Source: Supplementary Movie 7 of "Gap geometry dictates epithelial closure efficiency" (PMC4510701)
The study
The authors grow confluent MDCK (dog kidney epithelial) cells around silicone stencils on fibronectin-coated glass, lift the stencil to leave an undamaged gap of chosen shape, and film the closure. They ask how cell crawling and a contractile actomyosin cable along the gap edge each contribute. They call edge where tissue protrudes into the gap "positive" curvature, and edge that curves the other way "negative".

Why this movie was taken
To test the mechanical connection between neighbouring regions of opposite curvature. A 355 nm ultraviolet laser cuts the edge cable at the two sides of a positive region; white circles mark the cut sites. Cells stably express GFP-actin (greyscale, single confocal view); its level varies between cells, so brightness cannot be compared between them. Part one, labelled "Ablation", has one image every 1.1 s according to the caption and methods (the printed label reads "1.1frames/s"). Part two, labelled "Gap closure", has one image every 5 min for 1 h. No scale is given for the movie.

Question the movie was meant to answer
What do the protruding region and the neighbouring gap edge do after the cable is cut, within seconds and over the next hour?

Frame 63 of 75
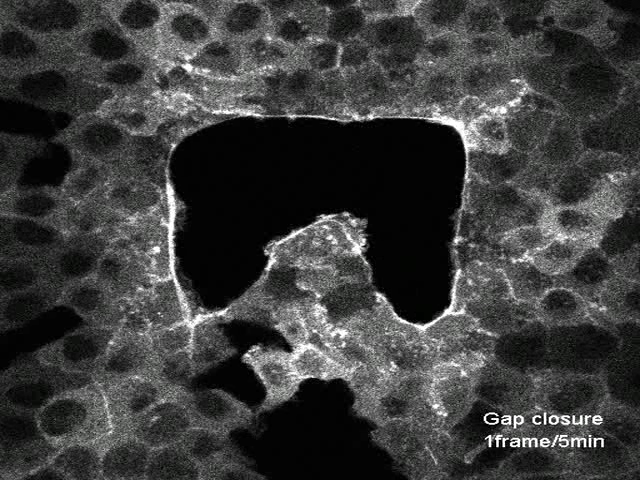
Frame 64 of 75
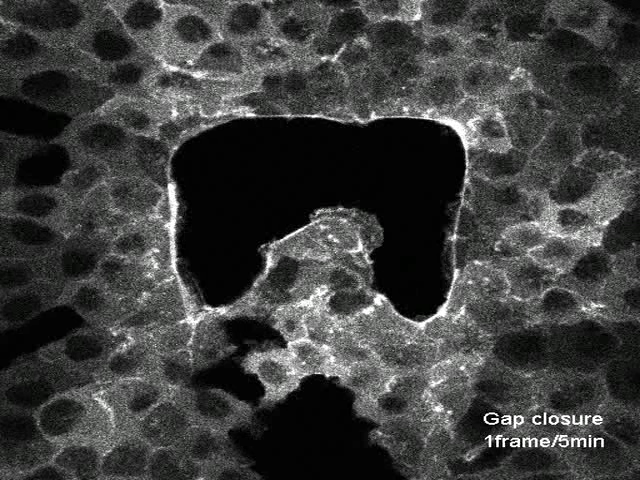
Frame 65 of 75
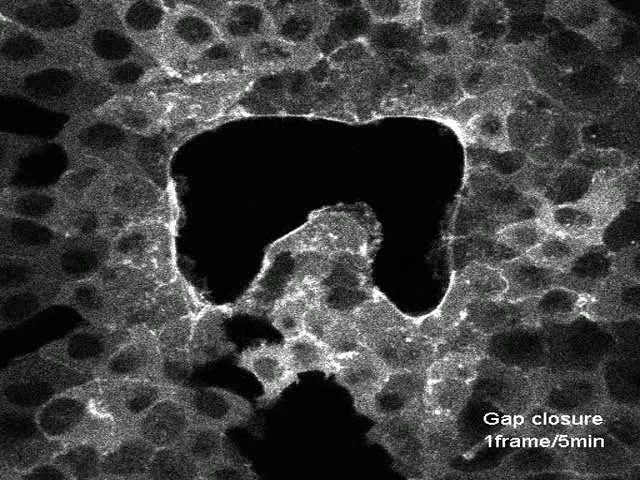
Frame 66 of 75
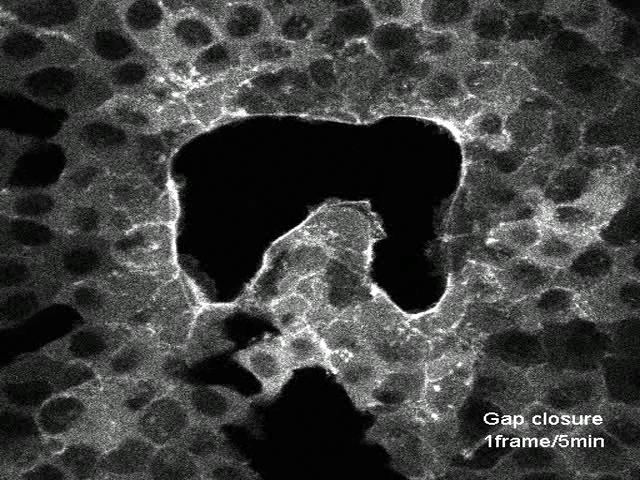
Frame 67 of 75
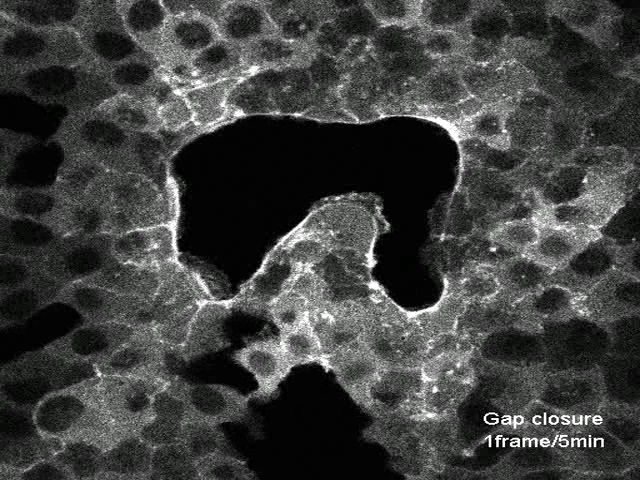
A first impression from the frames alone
With both flanks cut, the protruding tip advances about as far as the bays, so the peninsula keeps its height. Seen: over the hour the tip gains about 13% of the gap's width and the bay floors about 18% and 12%. Known: cable tension should pull a protruding edge back and concave floors forward, so an uncut gap should flatten as the bays catch up. Inference: cutting the flanks removed backward pull on the tip and part of the forward drive on the bays, so the opposite curvatures normally share one mechanical load. The movie contains no uncut control, and the cables appear to rebuild partway through.

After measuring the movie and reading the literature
Cutting edge cable frees protruding tissue to advance
In one gap whose actin cable was cut on both sides of a tongue of tissue, the tip moved into the gap about as far as the hollows beside it, whereas in all five uncut, drug-free notched gaps measured the hollows caught up with the tip; the source paper already plots the cut result.

What is missing comes first: there is one cut gap on film, no sham-irradiated gap, no one-flank cut and no matched control. What the cut caused is therefore inferred.

A tongue of epithelium protruding into a gap should be held back by a contractile cable along its edge, because tension in a convex edge pulls inward, while it helps the hollows on either side forward. An undisturbed notch should flatten. Here both flanks were cut, and the notch did not.

The observation holds in this 1 gap. In an hour the tip advances 41 px and the bay floors 49 and 32 px; mean height goes from 104.0 to 104.5 px at three thresholds within about 2 px, without drift at the top. The mean hides a left side that loses 8 px and a right side that gains 9, and height slips about 7 px from its maximum. The file is stretched horizontally, so the reader's percentages become about 19, 23 and 15%.

In uncut, drug-free gaps the notch collapses in 5 of 5 distinct gaps, and the tip ends nearly where it began in 4 of 5. The fifth, on 40 ug/ml fibronectin, advances at the tip and still loses its notch. Movie 2's tip also moves 23 px forward before falling back. With Arp2/3 blocked the tip stays still; with myosin blocked it advances, though 31% of the height is lost in an hour. Together this favours release of a backward pull on a crawling tip. Upward flow of the lower sheet contributes but also occurs where the tip stays still. The right cable regains contrast within about 15 min while the tip keeps advancing, which the simple account does not explain.

It is not new. Fig. 4d-f shows this gap and plots tip and bay advance for four experiments, about 15 and 18 um at one hour, and the text draws the same conclusion.

The reader's second inference, that the bays lost drive, is contradicted by the text, which says they moved as in controls, though Fig. 4f draws no control curve. In this gap the bays advanced about 20% of gap height, against 34-42% in 3 of 3 uncut gaps compared, and the paper's model puts crawling alone near 15 um/h. But the distant top edge was slow too, so a slow batch or light damage explains this equally well. That remainder needs matched and sham-cut gaps.

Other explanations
1. Strong crawling by this tip, independent of the cuts (about 12%). For: ruffles on the tip before and after cutting; the 40 ug/ml uncut tip advances 60 px; some uncut fingers sustain motion (Suppl. Fig. 6). Against: height still collapses in that 40 ug/ml gap and in 5 of 5 uncut gaps; the paper averages four cut experiments with the same mean behaviour.
2. The lower sheet slides up, carrying tip and bays together (contributes; about 10% as sufficient cause). For: upward flow. Against: sheet flow is visible in Movie 1, where the tip stays still.
3. Laser injury or a slow batch holds the bays back, so height lasts longer (10-15% as contributor). For: area loss 44% in 1 h versus 61-77% in four uncut gaps-in-movies: 72% Movie 1, 77% Movie 2, 71% and 61% Movie 8 at 20 and 5 ug/ml (the first and third are the same gap). Against: does not explain the tip's advance.
4. Drift, focus or threshold artefact (<2%): top edge steady and three thresholds agree.

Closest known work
PMC4510701 (opened; the source) is nearest: same gap, same two measurements, same conclusion about the tip. What is left: constant height put in words, and the doubt about 'unchanged' bays. PMC12527913 (opened in part): convex edges crawl, concave edges use the purse-string, citing the source; no flank cutting in the passages seen. PMC10482382 (opened in part): model of curvature-dependent modes; no flank cutting in the passages seen. PMC4309897 and PMC6110746: search results only. Reffay et al. 2014 was seen only as a citation and not read; its finger-cable work is a lead from memory.

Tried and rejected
Drift and threshold artefacts. Bulk flow as sole cause. Cable rebuilding from edge contrast: informative only on the right flank. Counting Movies 1, 8 and 9 at 20 ug/ml as separate controls: rejected, one gap. Speeds in um/h from the movie alone: rejected, no scale and stretched horizontally. Movie 9 outlines are partly blocked by labels at the top, so only tip and floors were used. The 35 min frame at 40 ug/ml segmented poorly and is not used. The tip's own speed before the cut cannot be tested: the pre-cut sequence lasts seconds.

